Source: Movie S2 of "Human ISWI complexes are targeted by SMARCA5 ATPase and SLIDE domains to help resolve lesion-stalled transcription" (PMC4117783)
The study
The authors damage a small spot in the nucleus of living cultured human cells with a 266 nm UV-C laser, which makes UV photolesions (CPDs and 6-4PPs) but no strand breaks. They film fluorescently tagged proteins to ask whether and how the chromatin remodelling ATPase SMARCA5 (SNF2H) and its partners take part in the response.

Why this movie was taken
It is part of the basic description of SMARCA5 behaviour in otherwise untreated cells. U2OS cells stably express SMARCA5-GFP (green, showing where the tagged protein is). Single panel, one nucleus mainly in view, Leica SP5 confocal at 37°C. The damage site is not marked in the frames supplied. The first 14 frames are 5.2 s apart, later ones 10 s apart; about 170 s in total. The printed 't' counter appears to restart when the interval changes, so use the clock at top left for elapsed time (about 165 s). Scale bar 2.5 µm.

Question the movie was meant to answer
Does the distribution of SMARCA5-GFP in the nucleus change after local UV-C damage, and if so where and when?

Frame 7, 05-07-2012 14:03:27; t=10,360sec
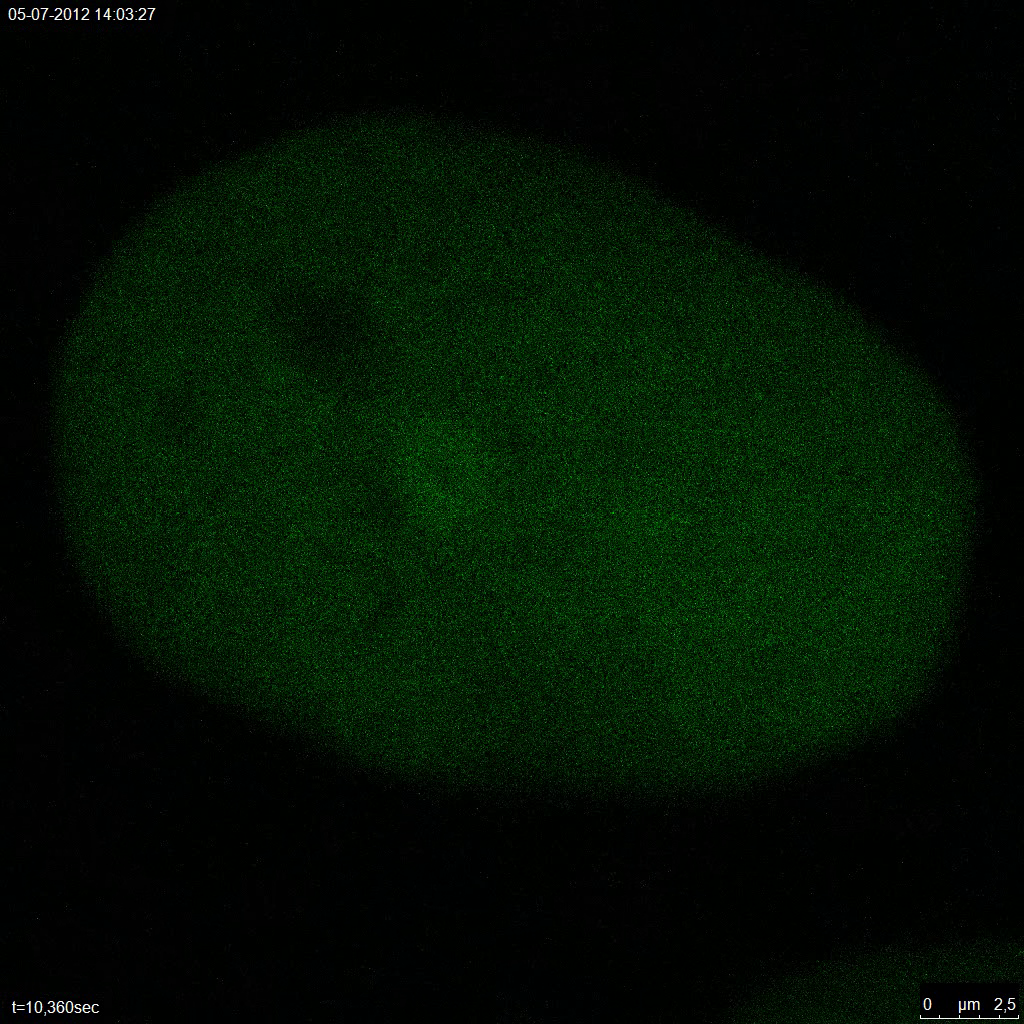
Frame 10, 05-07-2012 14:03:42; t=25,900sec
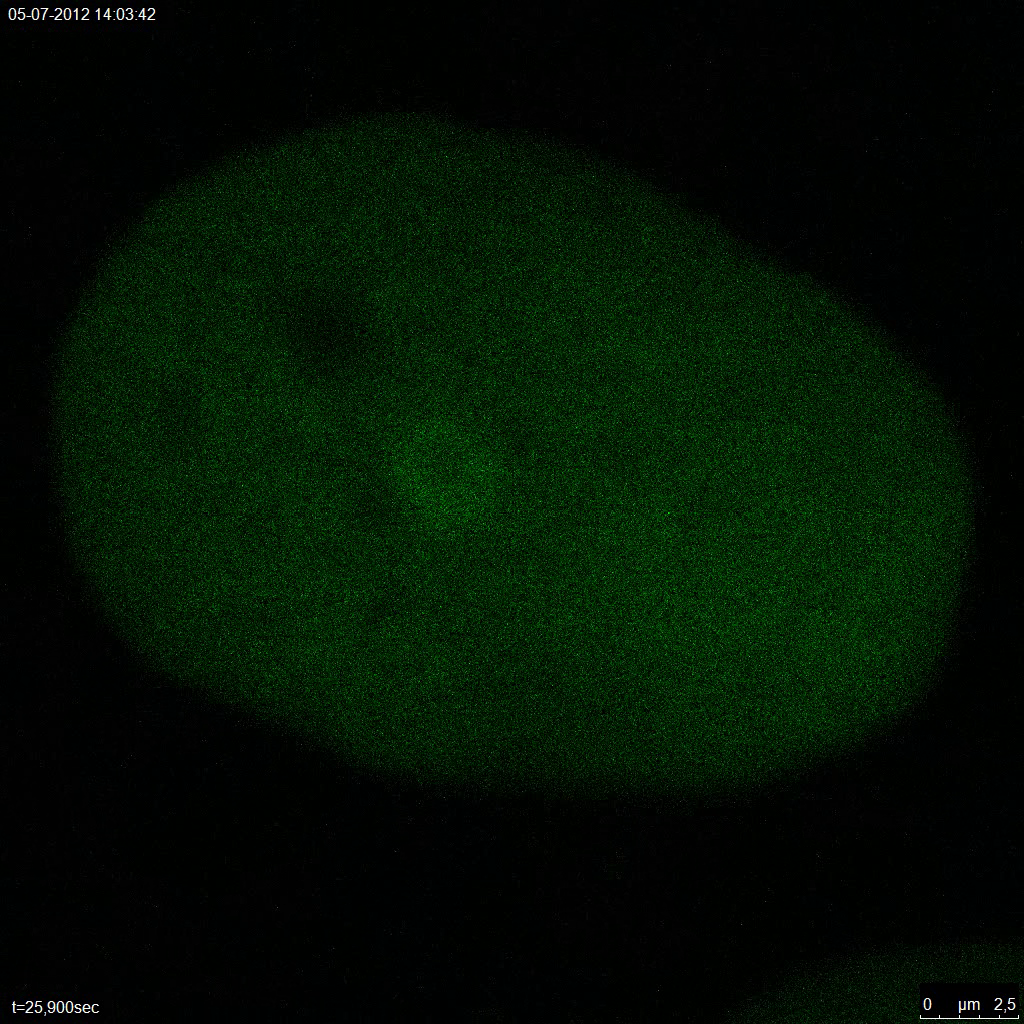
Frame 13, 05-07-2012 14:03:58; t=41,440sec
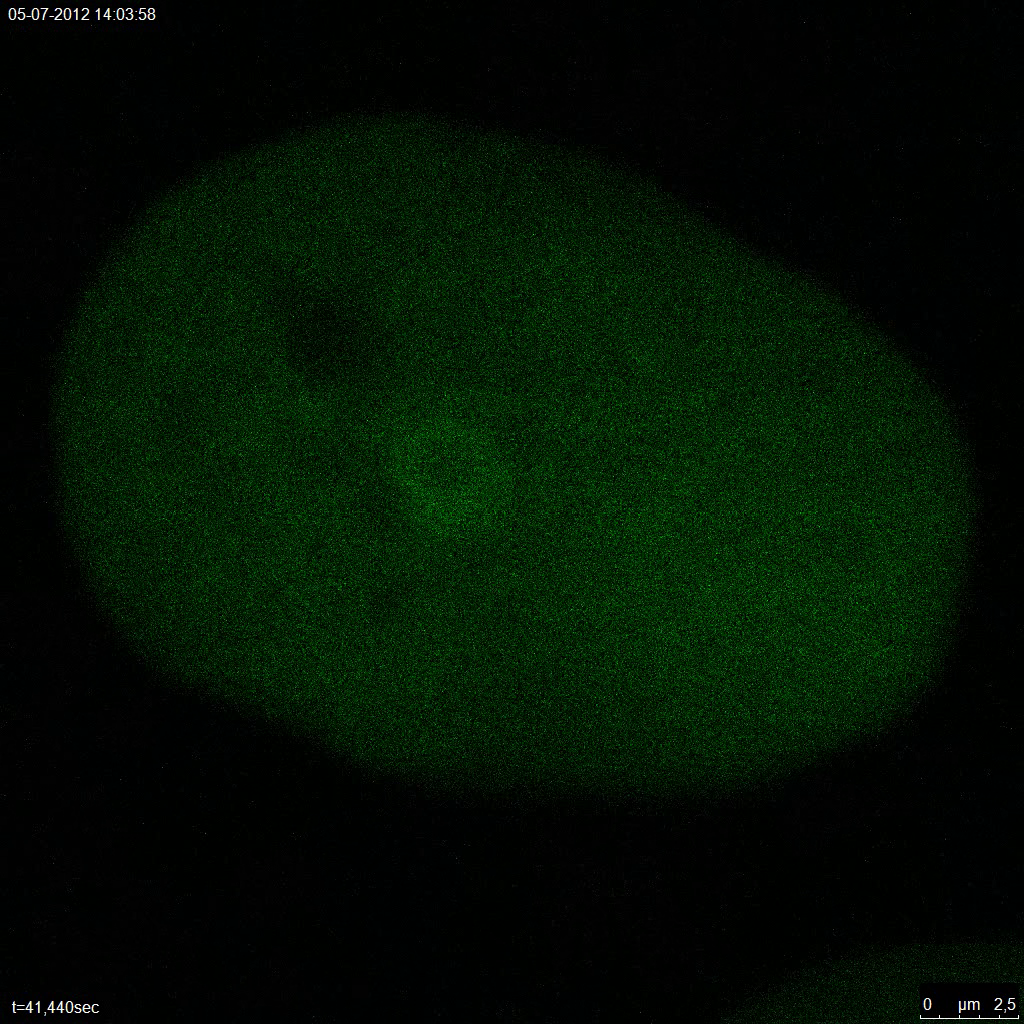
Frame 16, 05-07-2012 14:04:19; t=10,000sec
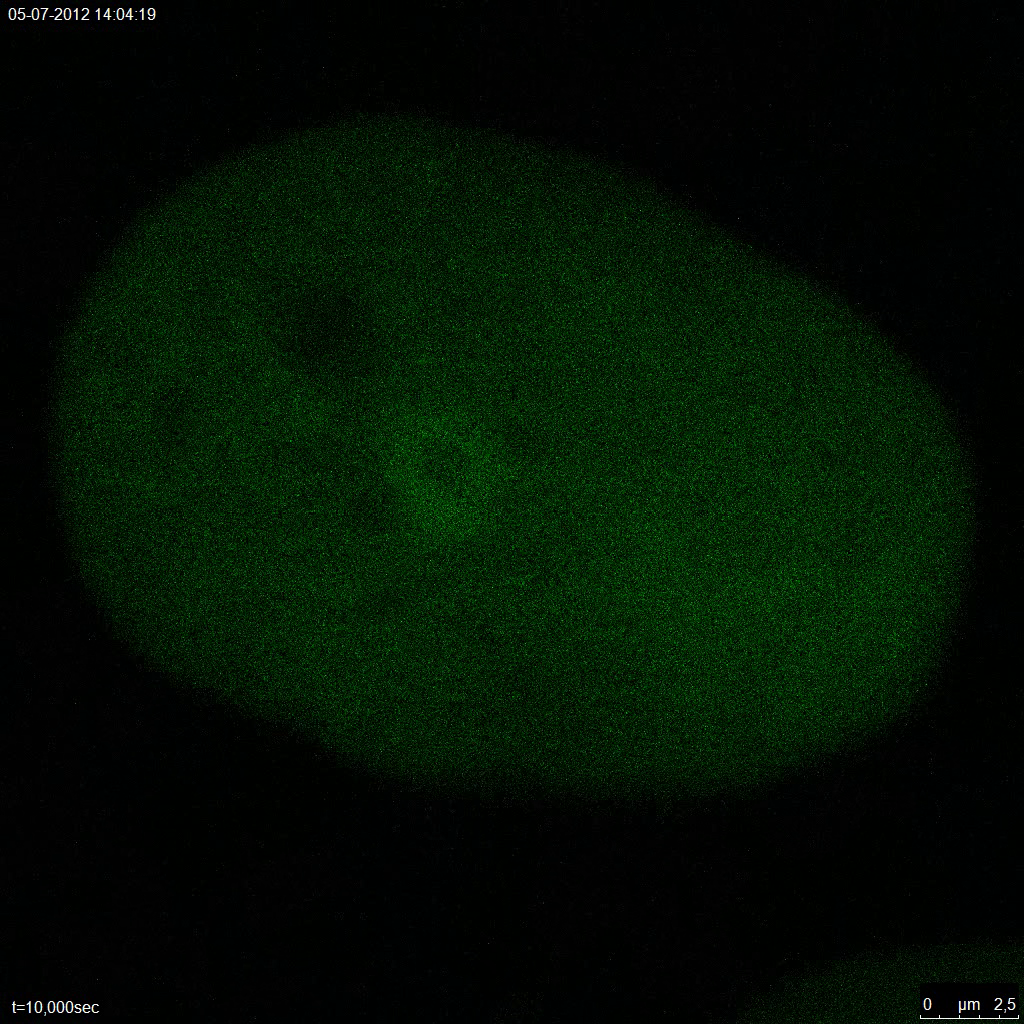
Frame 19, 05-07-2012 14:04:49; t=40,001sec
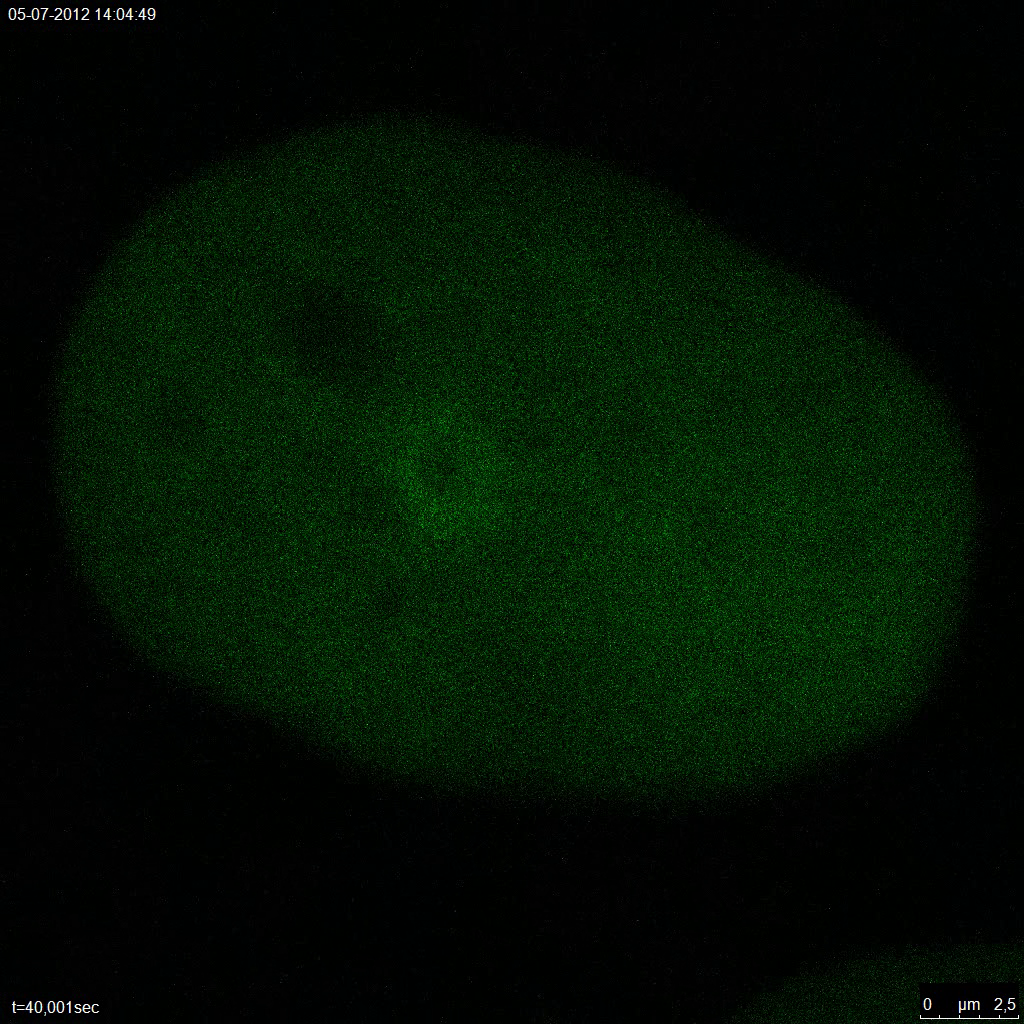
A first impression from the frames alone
The core gains SMARCA5 first, then loses its excess while the rim keeps gaining. Seen: the first patch (frames 5 and 6) is filled. By the measurements in the notes, the core reached nearly 20% above baseline, held about 12 to 15% to frame 13, and fell to within about 5% by frame 19. The rim rose over the same time. Inference: SMARCA5 can initially bind the most damaged chromatin and then loses that binding, so its absence from the core is acquired and not immediate. Possible causes are displacement by arriving repair proteins, nucleosome loss or modification, local chromatin dilution, or core molecules rebinding in the flank. A two-step load-and-leave behaviour is not explained by the background and differs from a site that never bound SMARCA5.

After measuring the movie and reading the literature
Remodeller fills UV-damaged spot, then leaves its centre
In one filmed cell, the chromatin-remodelling protein SMARCA5 first gathers across a whole UV-damaged spot, then over about a minute its signal falls back in the centre while a ring around it grows, as the source paper itself reports.

SMARCA5 moves nucleosomes. In this one cell it enters the middle of a UV-damaged spot before its excess there is lost. The first post-damage frames show a filled patch. The central 0.75 µm then falls from 118% of baseline to 102%, while a rim about 1 µm out climbs from 118% to 138% and the ring widens.

The fall is not an imaging fault. None of 150 same-sized discs elsewhere fell as far. It survives alignment and nine centre and size choices, though its depth varies with placement. Nuclear area and nucleolar contrast are steady. The reader's plateau to frame 13 is not supportable: noise of about 4.6 points per frame fits a gradual decline equally well.

This is the source paper's own finding. The abstract states it, the movie is titled accumulation and redistribution, and Fig 2A plots a centre rising to about 118% and returning to about 100%. Nothing in the observation is left as new. But strong core loss is not universal there: by eye, 5 of 9 untreated or wild-type centre curves fall clearly and 4 of 9 hardly fall, while the rim rises in all nine.

The interpretation, early binding then loss, is partly supported. Early filling followed by a hollow is seen; why the core empties is untested. Without the HAND domain SMARCA5 piles up in the centre and gains no rim, but even that mutant declines in the centre, so HAND is tied to the rim gain more firmly than to the core loss. Olaparib changes neither curve. CSB knockdown does not change the plotted SMARCA5 curve, but no centre curve is shown, so displacement is disfavoured and not excluded. Simple transfer from core to rim is unlikely, since total excess far outgrows anything the core held (inference).

CSB, in the only other movie, forms no ring. Its core also declines, to a ratio of 0.87-0.89 against 0.87 for SMARCA5, which would suit a general thinning of core chromatin such as that known for UVC-damaged heterochromatin. This is weak: it is one drifting cell, up to 9 of 150 null discs match it, and CSB keeps 70-78% of its excess against 11-28% for SMARCA5. A histone or DNA label would be needed. I score this low: real, correctly seen, already published.

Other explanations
1. Core dilution or general loss of binding substrate, not exclusive of the main reading: about 35% as a substantial contributor. For: late/early core ratio is 0.866 for SMARCA5 and 0.866-0.889 for CSB; ATPase-dead, SLIDE and HAND mutants all decline in the centre; UVC-damaged mouse chromocenters open within minutes without PARP. Against: as a share of the excess, SMARCA5 keeps 11-28% and CSB 70-78%; 4 of 9 SMARCA5 control curves barely decline. The CSB ratio is weak evidence: 0-9 of 150 null discs fell as far, depending on tracking and radius, in 1 cell that drifts. Decisive test (histone or DNA label) unavailable.
2. ACF1-to-WSTF handover, about 20%. For: their patterns. Against: no change by co-immunoprecipitation, which the authors call possibly insensitive.
3. Displacement by repair proteins, about 8%. Against: CSB knockdown leaves the plotted SMARCA5 curve unchanged, but that one curve looks peripheral and no centre curve is shown; XPC-, CSB- and UVSSA-deficient cells are single images. So this is disfavoured, not excluded.
4. PARP-driven loss, under 5%: olaparib and PJ34 curves resemble control; PJ34's control has little core loss, so only olaparib tests it.
5. Bleaching, drift or focus, under 3%.
6. Core molecules as the main rim source, about 5%: intensity budget against.

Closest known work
PMC4117783 (opened): the source. Same cells, damage, fill-then-hollow sequence and plotted kinetics; nothing in the observation is left as new.
PMC8065061 (passages opened): nearest independent paper; PARP-independent opening of UVC-damaged mouse heterochromatin within minutes. Same damage type; differs in tracking chromatin, not SMARCA5.
PMC4041463 (passages opened): SNF2h accumulates rapidly and persistently at laser breaks; no core emptying in passages read.
PMC5520108 (passages opened): SNF2H and ACF1 at UV sites by immunostaining; no ring in passages read.
PMC5636791 (search opening only): BAZ1A and BAZ1B each recruit SMARCA5 to damaged chromatin.

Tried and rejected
Bleaching, drift, focus and centre choice do not explain the fall. Core-to-rim transfer as the main rim source fails on intensity budget. A core plateau to frame 13 is not supportable. My first statement that CSB and SMARCA5 lose the same fraction was narrowed after a null test. Searches found no closer paper than the source.

